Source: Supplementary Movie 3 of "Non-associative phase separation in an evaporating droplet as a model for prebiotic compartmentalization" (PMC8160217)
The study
The authors let small water droplets containing two neutral polymers, polyethylene glycol (PEG) and dextran, dry on clean glass. They film the polymers and added nucleic acids, as a cell-free model for conditions on the early Earth.

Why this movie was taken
It follows DNA added to such a droplet. There are no cells. The starting solution is one mixed phase of 9 wt% PEG and 4 wt% dextran, with 10 µM Cy5-labelled single-stranded DNA and 0.5 wt% FITC-dextran. Droplets evaporate in room air (methods: 0.5 µl, about 22 °C, 55–65% humidity). Three panels, left to right: bright field; FITC-dextran (green, reports dextran; printed label "FITC labelled dextran-rich phase"); Cy5 (red, reports DNA; printed label "Localization of Cy5 labelled DNA"). PEG is not labelled. At the first frame only part of the droplet is in view, at lower right of each panel. Printed clocks (min:s) run from 00:00 to about 03:28 and differ by milliseconds between panels. Scale bar 500 µm.

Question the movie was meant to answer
How are the dextran and DNA signals distributed in the droplet as it evaporates, does this change over time, and how do the two compare?

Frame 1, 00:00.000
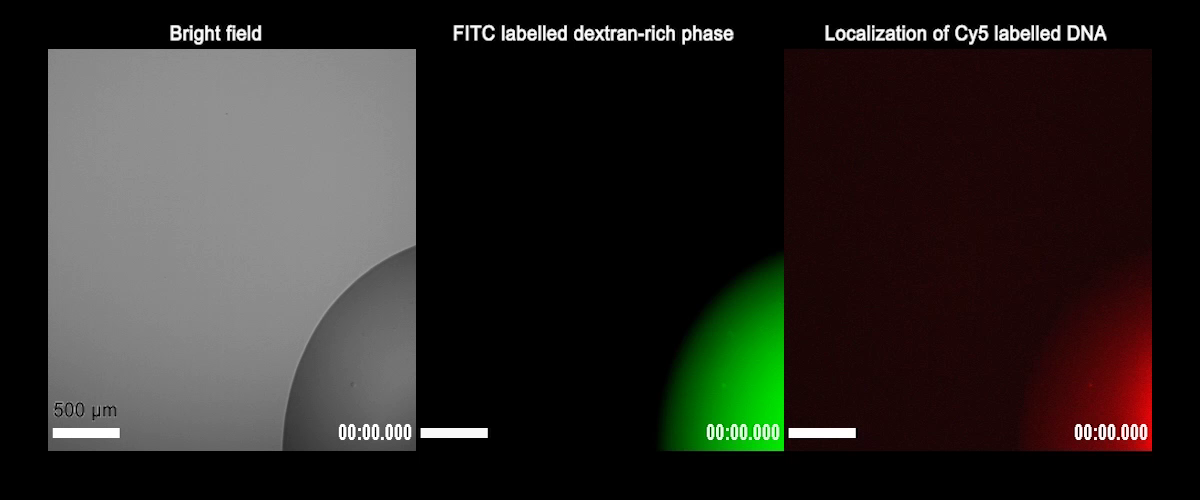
The system is a cell-free droplet of water, PEG, dextran and single-stranded DNA drying on glass. PEG and dextran are both neutral, but at high enough concentration they exclude one another and split into PEG-rich and dextran-rich phases. This droplet starts below that threshold, as one mixed phase. Evaporation removes only water, so it should concentrate the polymers until they demix. In other drying droplets, water loss is fastest at the thin contact line, so demixing probably begins there, while evaporation-driven flows can move the new phases around. In other PEG/dextran systems, nucleic acids usually favour the dextran-rich phase. The experiment asks whether drying alone can create such compartments and gather DNA in them, a possible route to concentrating nucleic acids on the early Earth.

For now the droplet appears still mixed. Bright field shows a smooth interior within a sharp contact line, and FITC-dextran and Cy5-DNA both rise smoothly from the edge inward, with no resolved domains or bright rim. That gradient is expected if uniformly dissolved molecules sit in a dome that thickens inward, so it need not mean central enrichment. DNA fades more steeply toward the edge than dextran, but differences in detection or illumination could explain this, so I would not yet read it as separation.

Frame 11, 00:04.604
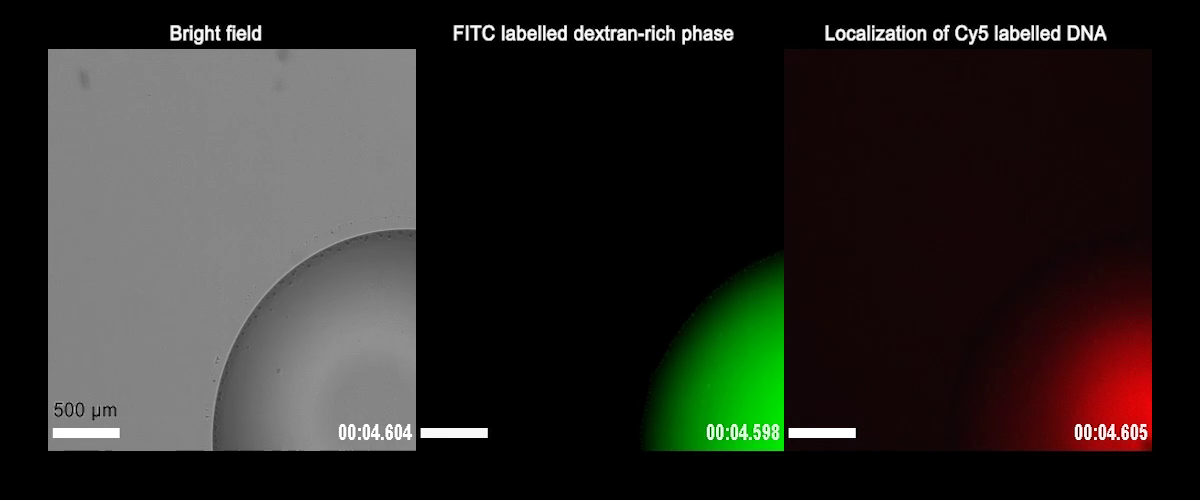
The droplet is losing its grip on the glass at its edge, and dextran-rich domains may be starting to form there. At first the contact line becomes kinked, as if pinned at several points. It then springs back to a smooth arc tens of micrometres inward, leaving tiny deposits where it had been held. These are probably polymer-rich residue, since water loss is fastest at this thin margin.

Dark specks also line the inside of the rim, where the interior had been smooth. FITC-dextran shows faint dots strung along the contact line, so at least some of the material there probably contains dextran. They could be the first demixed domains, or residue and particles gathered at the pinned line. The DNA signal at the rim is too weak to show whether they hold DNA.

Away from the rim, both molecules still grade smoothly inward, as expected of a mixed dome. The droplet did not spread: the field shifted, exposing more of its DNA-bright centre. The dextran panel still shows the kinked outline that bright field has already lost, so it seems to lag by about one time point and the two profiles cannot yet be compared.

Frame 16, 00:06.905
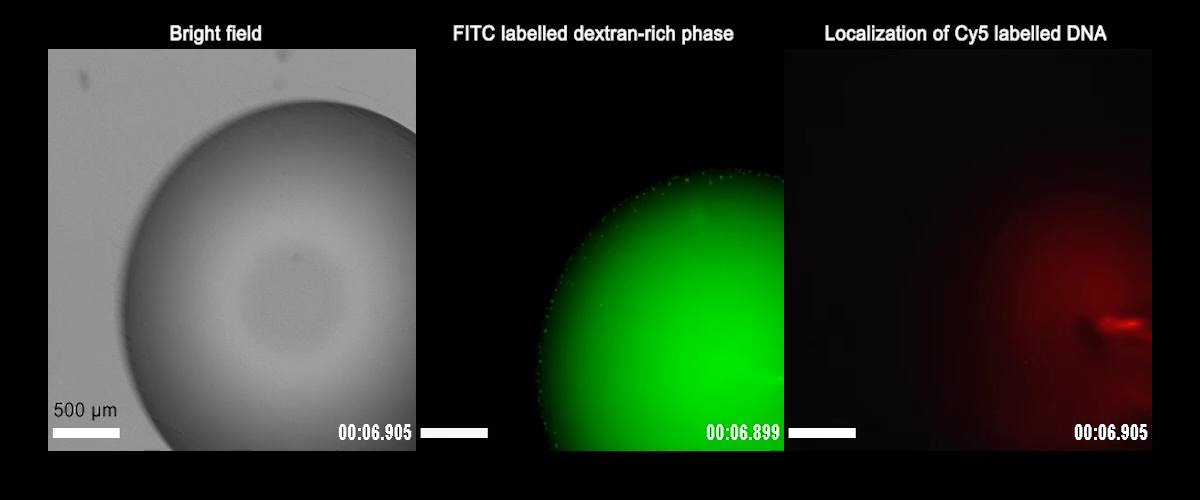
Dextran is probably starting to demix at the droplet's margin. FITC-dextran now marks a string of discrete bright spots along the contact line, larger and brighter than the faint dots before, with a few lying just inside it. Evaporation should concentrate both polymers fastest at this thin edge, so the spots are plausibly the first dextran-rich droplets. Some may instead be residue left by the retreating line, and sharper focus could add to their brightness.

DNA shows no matching spots, but its signal at the rim is too weak to exclude uptake. Both molecules otherwise still grade smoothly inward, so the bulk looks mixed. The bright DNA streak with a dark neighbour is probably glare or debris, not a phase. The dimmer DNA glow likely reflects imaging changes, since drying cannot remove DNA. The larger visible area comes from another field shift, not spreading, and the panels remain misaligned.

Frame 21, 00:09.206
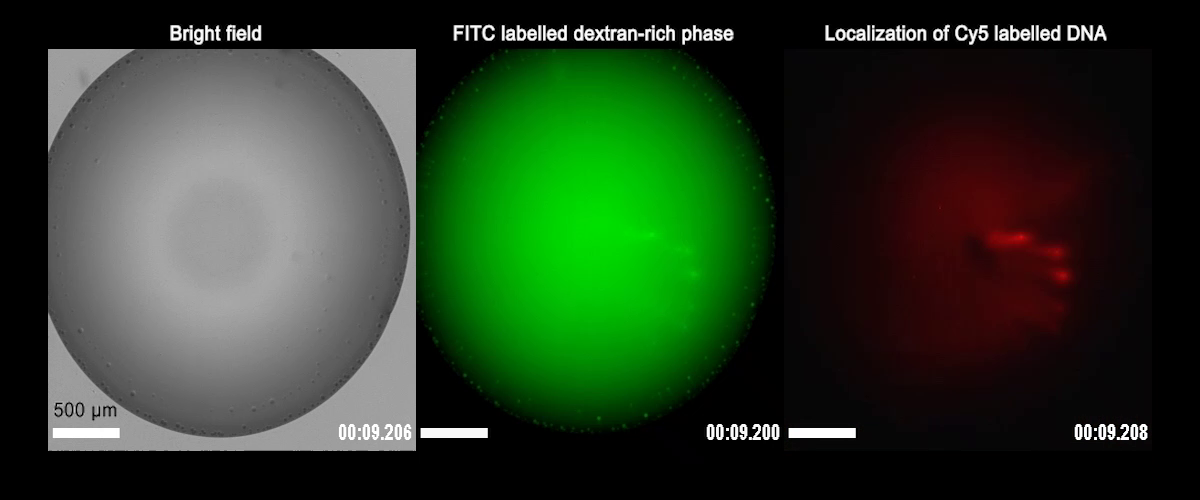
Dextran is probably demixing around the whole margin. With almost the entire droplet in view, FITC-dextran spots ring the contact line, and bright field shows small bodies just inside it, some farther in. This fits fast water loss all along the thin edge, though deposits or trapped particles could look similar. How many are new is unclear, because the field shifted again and the rim is in sharper focus.

The bulk still looks mixed: dextran grades smoothly from centre to edge. The panels now roughly align, and DNA still fades sooner than dextran and shows no rim spots. Weak detection could explain this, so it does not establish exclusion.

Off-centre, DNA forms a chain of bright spots beside uneven lobes, and faint dextran spots match them. The streak I called glare or debris kept its place within the droplet, so a real DNA- and dextran-containing aggregate is possible. However, bright field shows no clear matching body, so light redirected by the curved droplet remains plausible.

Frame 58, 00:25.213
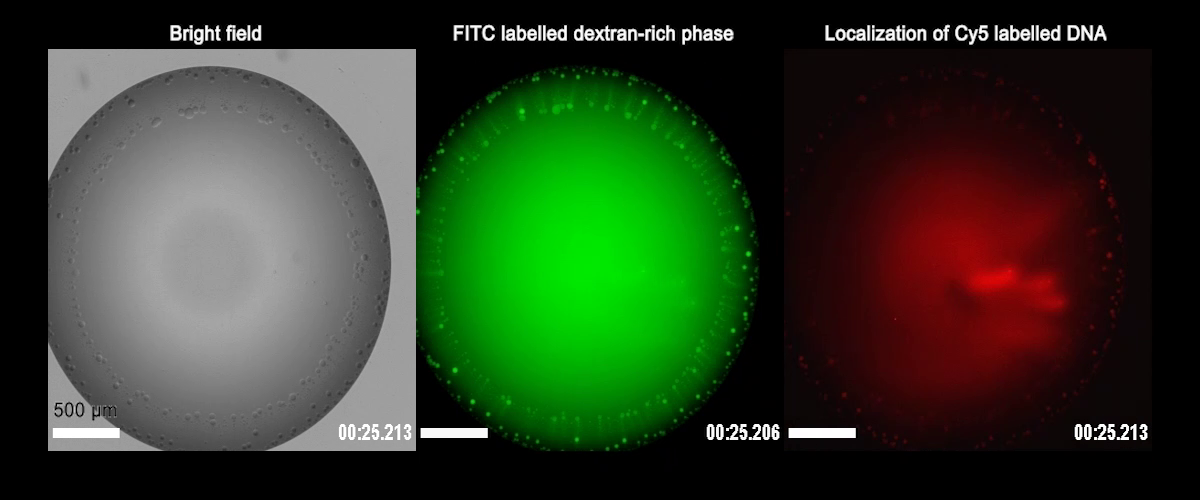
The droplet margin is now demixing, and its dextran-rich domains are probably taking up DNA. FITC-dextran spots along the contact line grow brighter and larger, and bright field shows matching bodies. From about 14–16 s, a second ring develops roughly 250–330 µm inside the edge, clearest first on one side and then around most of the droplet. Dextran streaks run radially near it, so evaporation-driven flow is probably stretching or carrying the domains, though I cannot tell which way. The inner ring could also be a demixing front advancing as water is lost. The contact line retreats over the same seconds, taking the droplet from about 2.8 to 2.7 mm across, so it is no longer firmly pinned while the rim demixes.

Cy5-DNA spots appear along the rim from about 14 s, first on the side nearest the DNA streak and then all around, and many match dextran spots; the inner ring's DNA signal is much weaker. The DNA panel brightened overall, which helps reveal them, but they exceed the dim fluid around them, supporting local enrichment.

The centre still looks mixed. The off-centre DNA streak blurs while its dextran spots fade, weakening the case for a shared aggregate.

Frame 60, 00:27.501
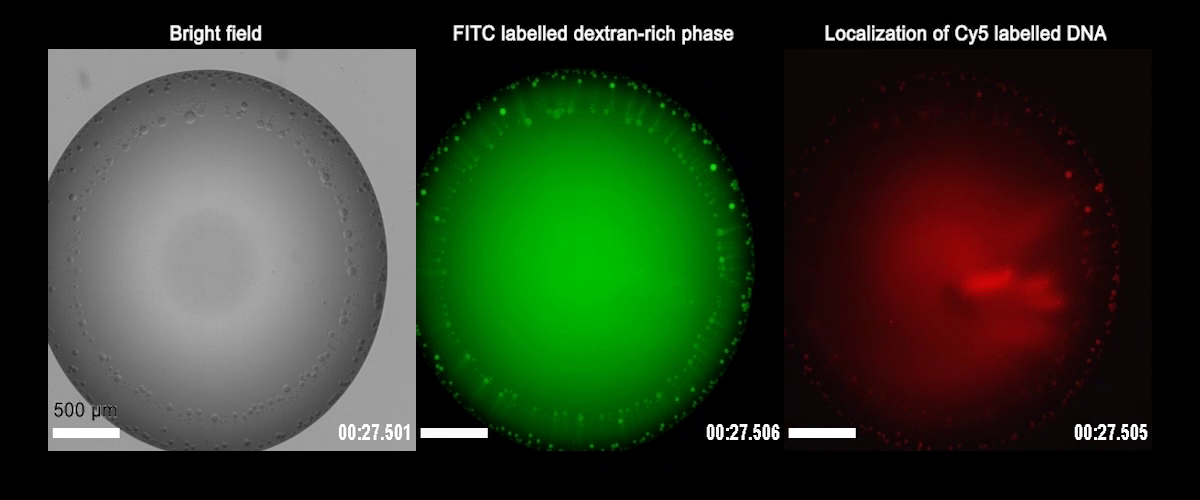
The dextran-rich domains at the margin are probably coarsening while they keep their DNA. Some FITC-dextran spots now look larger and stand farther inside the contact line, most clearly on the side nearest the DNA streak, and bright field shows larger rounded bodies. Fusion of liquid domains would explain this, since merging reduces the interface between phases, but I cannot follow individual domains through a merger. Their inward positions suggest flow is carrying some toward the inner ring, though growth in place remains possible.

Prominent Cy5-DNA spots appear near the largest dextran domains with a small offset, perhaps because the domains moved between channels. This strengthens the case for shared enrichment. The inner ring is still much weaker in DNA.

The central dextran glow dims by roughly a fifth, but remains smooth. Drying cannot remove dextran, and the small domains are unlikely to have drained the bulk this fast, so an exposure change is likelier. The droplet also narrows by about 20 µm, so the contact line is still creeping inward beneath a larger field shift.

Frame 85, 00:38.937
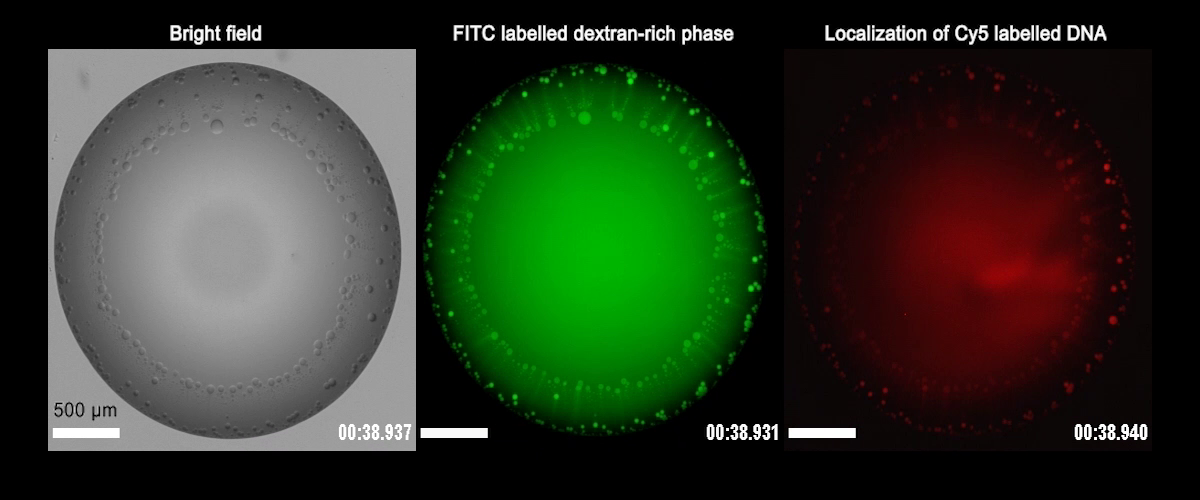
The dextran-rich domains are fusing and growing, and the inner ring of them is probably being carried toward the centre. The contact line itself draws in, narrowing the droplet by about 80 µm, yet the ring lies deeper behind it than before, about 330 µm inside on average and more than 400 µm for its leading domain. At about 34 s two touching domains in the ring become one elongated body, which rounds up within about 2 s. That is how liquid domains behave when interfacial tension pulls them together, so fusion clearly adds to the growth.

Many domains have FITC-dextran streaks running back toward the rim. Trailing tails would suit inward flow, perhaps part of an evaporation-driven circulation, but the streaks could instead be dextran feeding the domains, and a demixing front moving inward would also shift the ring.

Cy5-DNA still marks the rim domains, most strongly on the streak side, and now also faintly picks out parts of the inner ring, so these domains probably take up DNA too.

The centre remains smooth and apparently mixed. Its dextran glow rose and fell within seconds, supporting an exposure change; DNA brightness fluctuates as well, so its central dimming does not show depletion.

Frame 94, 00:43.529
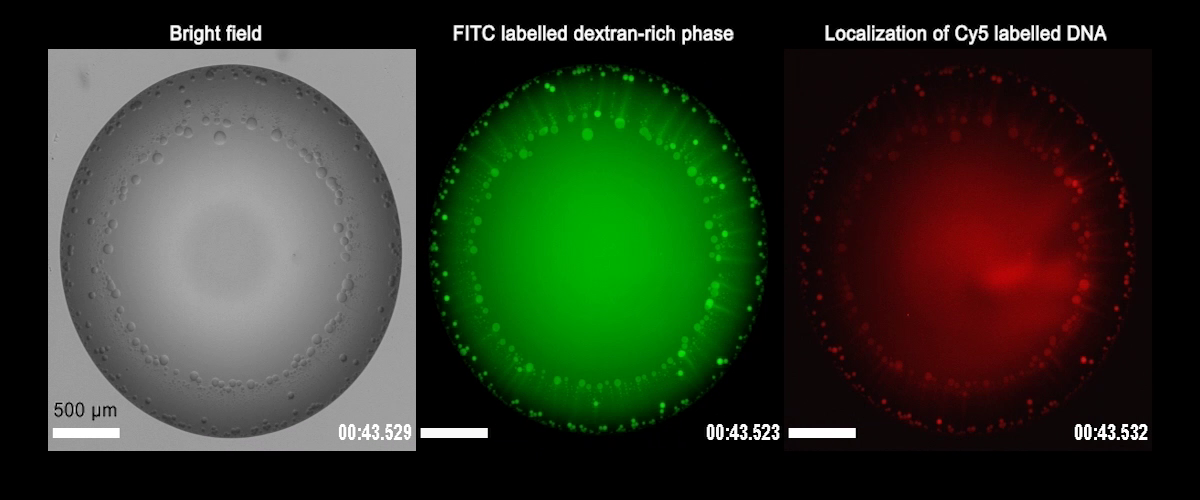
The dextran-rich domains are moving bodily toward the centre and taking DNA with them. A large, recognisable inner-ring domain, the product of the earlier fusion, shifts inward at each time point, roughly 70 µm in 4.6 s, while the nearby edge moves far less. This favours inward flow over a demixing front alone. Nothing in the movie reports what drives the flow; in similar polymer droplets drying on clean glass, inward transport followed by coalescence at the centre has been put down to Marangoni flow, driven by surface-tension differences [PMC10847435]. On one flank, two closely spaced dextran domains seem to touch and then give way to a rounder body, probably another fusion.

Cy5-DNA now marks much of the inner ring, matching FITC-dextran domains, and on the streak side it also traces radial lines toward the rim like those of dextran. The DNA panel brightened overall, but these structures exceed their surroundings, so DNA probably shares the dextran-rich phase.

The droplet narrows by only about 30 µm, much less than the domains travel. The centre still looks mixed; its dextran dip and recovery again suggests an exposure change.

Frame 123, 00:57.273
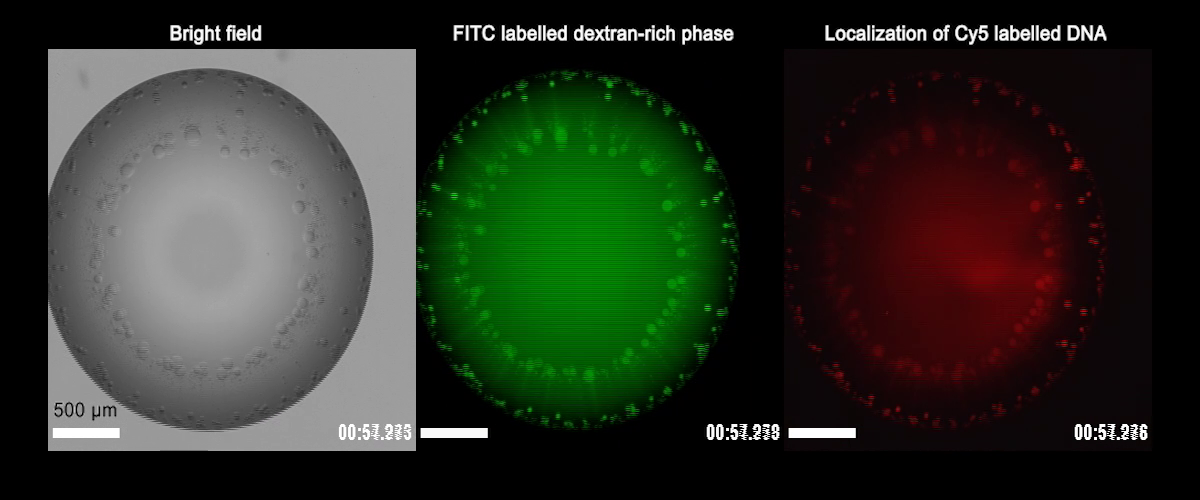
The dextran-rich domains keep moving toward the centre and coarsening into fewer, rounder bodies. Their ring contracts faster than the droplet: it lies deeper behind the contact line on most sides, although the line itself is retreating, narrowing the droplet by roughly 80 µm. This again supports inward transport, which edge retreat alone would not produce. In the part of the ring that holds the earlier leading domain, closely spaced FITC-dextran domains give way to an elongated body that rounds up within about 2 s, a second clear fusion in which the product relaxes under interfacial tension. Small dextran droplets trail toward the rim; they may be a following supply or broken-up tails.

Cy5-DNA still marks the domains in both rings, so DNA probably travels with the dextran-rich phase. Its overall brightness falls, rises and falls again, so the dimmer centre does not show depletion; the bulk still looks mixed. Doubled and striped spots come from overlapping time points during a field shift, not domain division.

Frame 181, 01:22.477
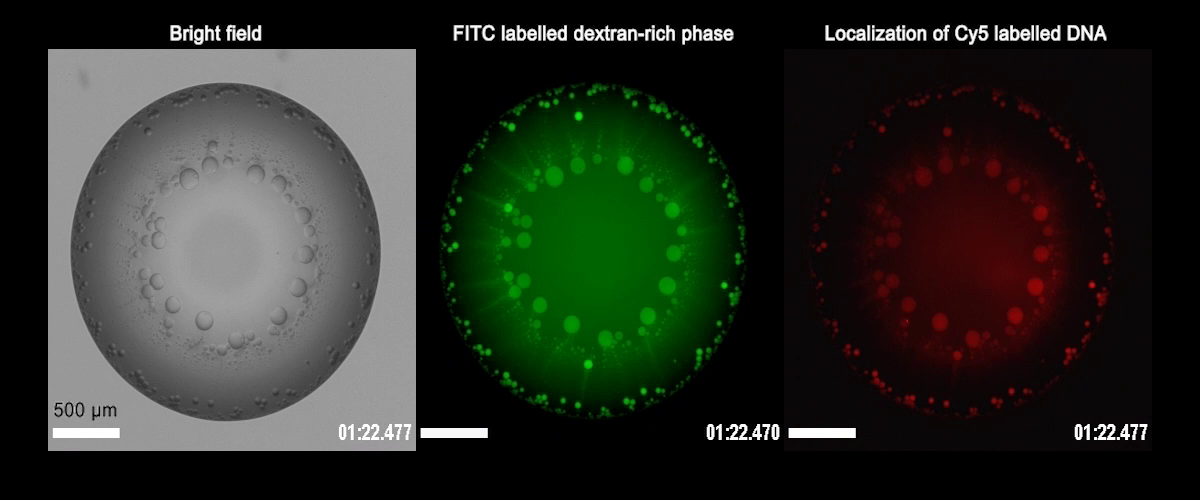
The dextran-rich domains are converging on the droplet's centre and fusing into fewer, larger liquid bodies that carry DNA. Their ring shrinks by roughly 350 µm in diameter while the droplet shrinks by only about 150 µm. The contact line is therefore clearly receding, but inward transport outpaces it. The largest domains are now about 140 µm wide. On the flank opposite the former DNA streak, two touching FITC-dextran domains are replaced within about 5 s by one larger round body, supporting fusion driven by interfacial tension.

Fine droplets and radial tails still trail these domains, and a few bright ones sit between rim and ring, so the margin probably keeps supplying dextran-rich phase.

Cy5-DNA matches nearly every large domain, strengthening the case for shared partitioning. The dextran domains also stand out more from the dimming centre, perhaps because they are thicker or the phases differ more; exposure changes prevent reading this as depletion. The DNA streak fades without leaving a body, favouring redirected light over an aggregate.

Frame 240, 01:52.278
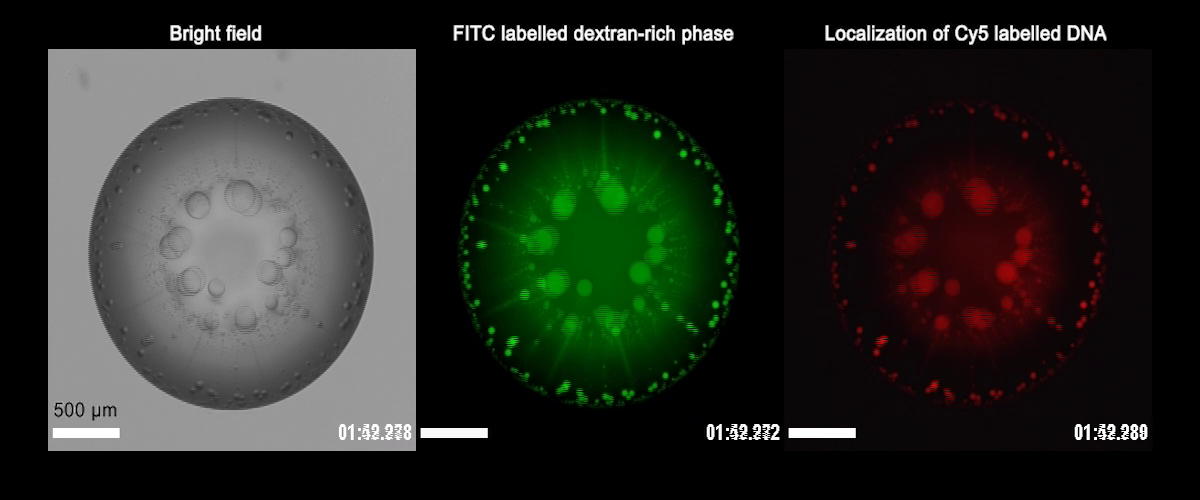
The dextran-rich domains are closing in on the droplet's centre and merging into fewer, larger liquid bodies, with roughly nine or ten large ones left of about fifteen. Neighbours fuse on several flanks: a cluster opposite the former DNA streak becomes one round body, and on the streak side two touching domains round up into one. The largest body forms last, on a flank between these, where two neighbours join at about 01:48 into an elongated product that rounds up within seconds to about 220 µm across. Such rounding again fits interfacial tension acting on liquid. The ring narrows by roughly 300 µm while the droplet loses only about 190 µm, so inward flow still outpaces contact-line retreat.

Small bright droplets cross from rim to ring, and one reaches a large domain and is no longer separate afterward. This supports the margin as a supply of dextran-rich phase.

Cy5-DNA still matches nearly every large dextran domain, including the newly merged ones, so fusion probably pools DNA as well. The fluid inside the ring still shows no domains of its own.

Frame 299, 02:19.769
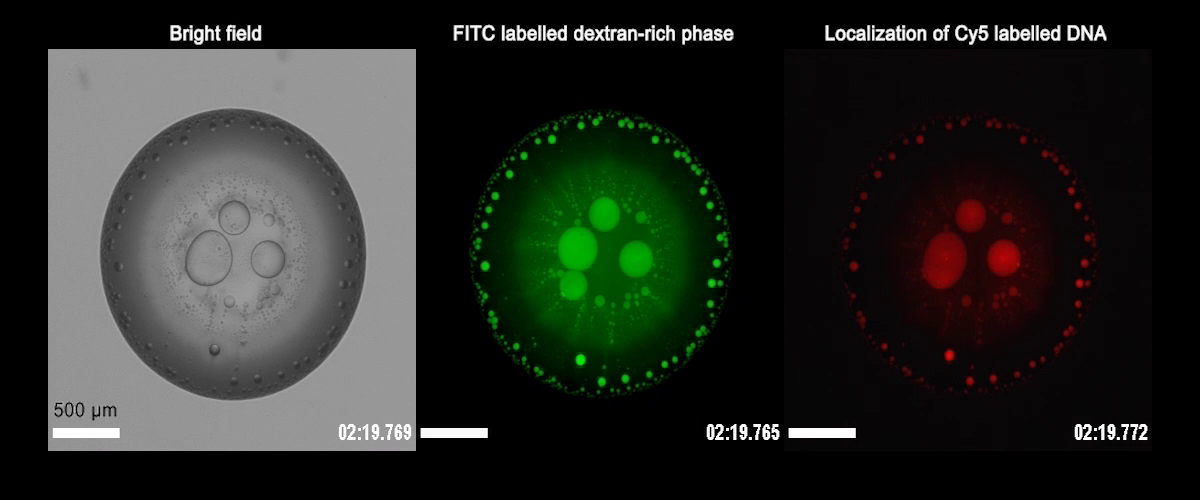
The dextran-rich domains have nearly reached the droplet's centre, where fusion leaves three or four large DNA-containing liquid bodies from nine or ten. Two neighbours opposite the former DNA streak become one body, and a chain on the streak side reduces to a touching pair, which fuses at about 02:13. Three neighbours opposite the streak then join one after another into a slightly egg-shaped body about 360 by 390 µm, still relaxing. Their ring's width roughly halves while the droplet narrows by only about 130 µm.

FITC-dextran still shows two touching bodies where bright field and Cy5-DNA show one. A droplet leaving the rim also lies farthest inward in bright field and least in dextran, so the panels probably lag by more than their clocks say; this is not DNA bridging separate dextran domains. That droplet carries both signals, supporting continued supply from the margin.

The body on the streak side is about 30% brighter in Cy5-DNA than its neighbours, though its dextran signal is much the same. It may hold more DNA, although the DNA panel has been brighter on that side from early on.

Because these sharp interfaces persist, I would now call the surrounding fluid probably PEG-rich, with residual dextran and DNA, rather than mixed.

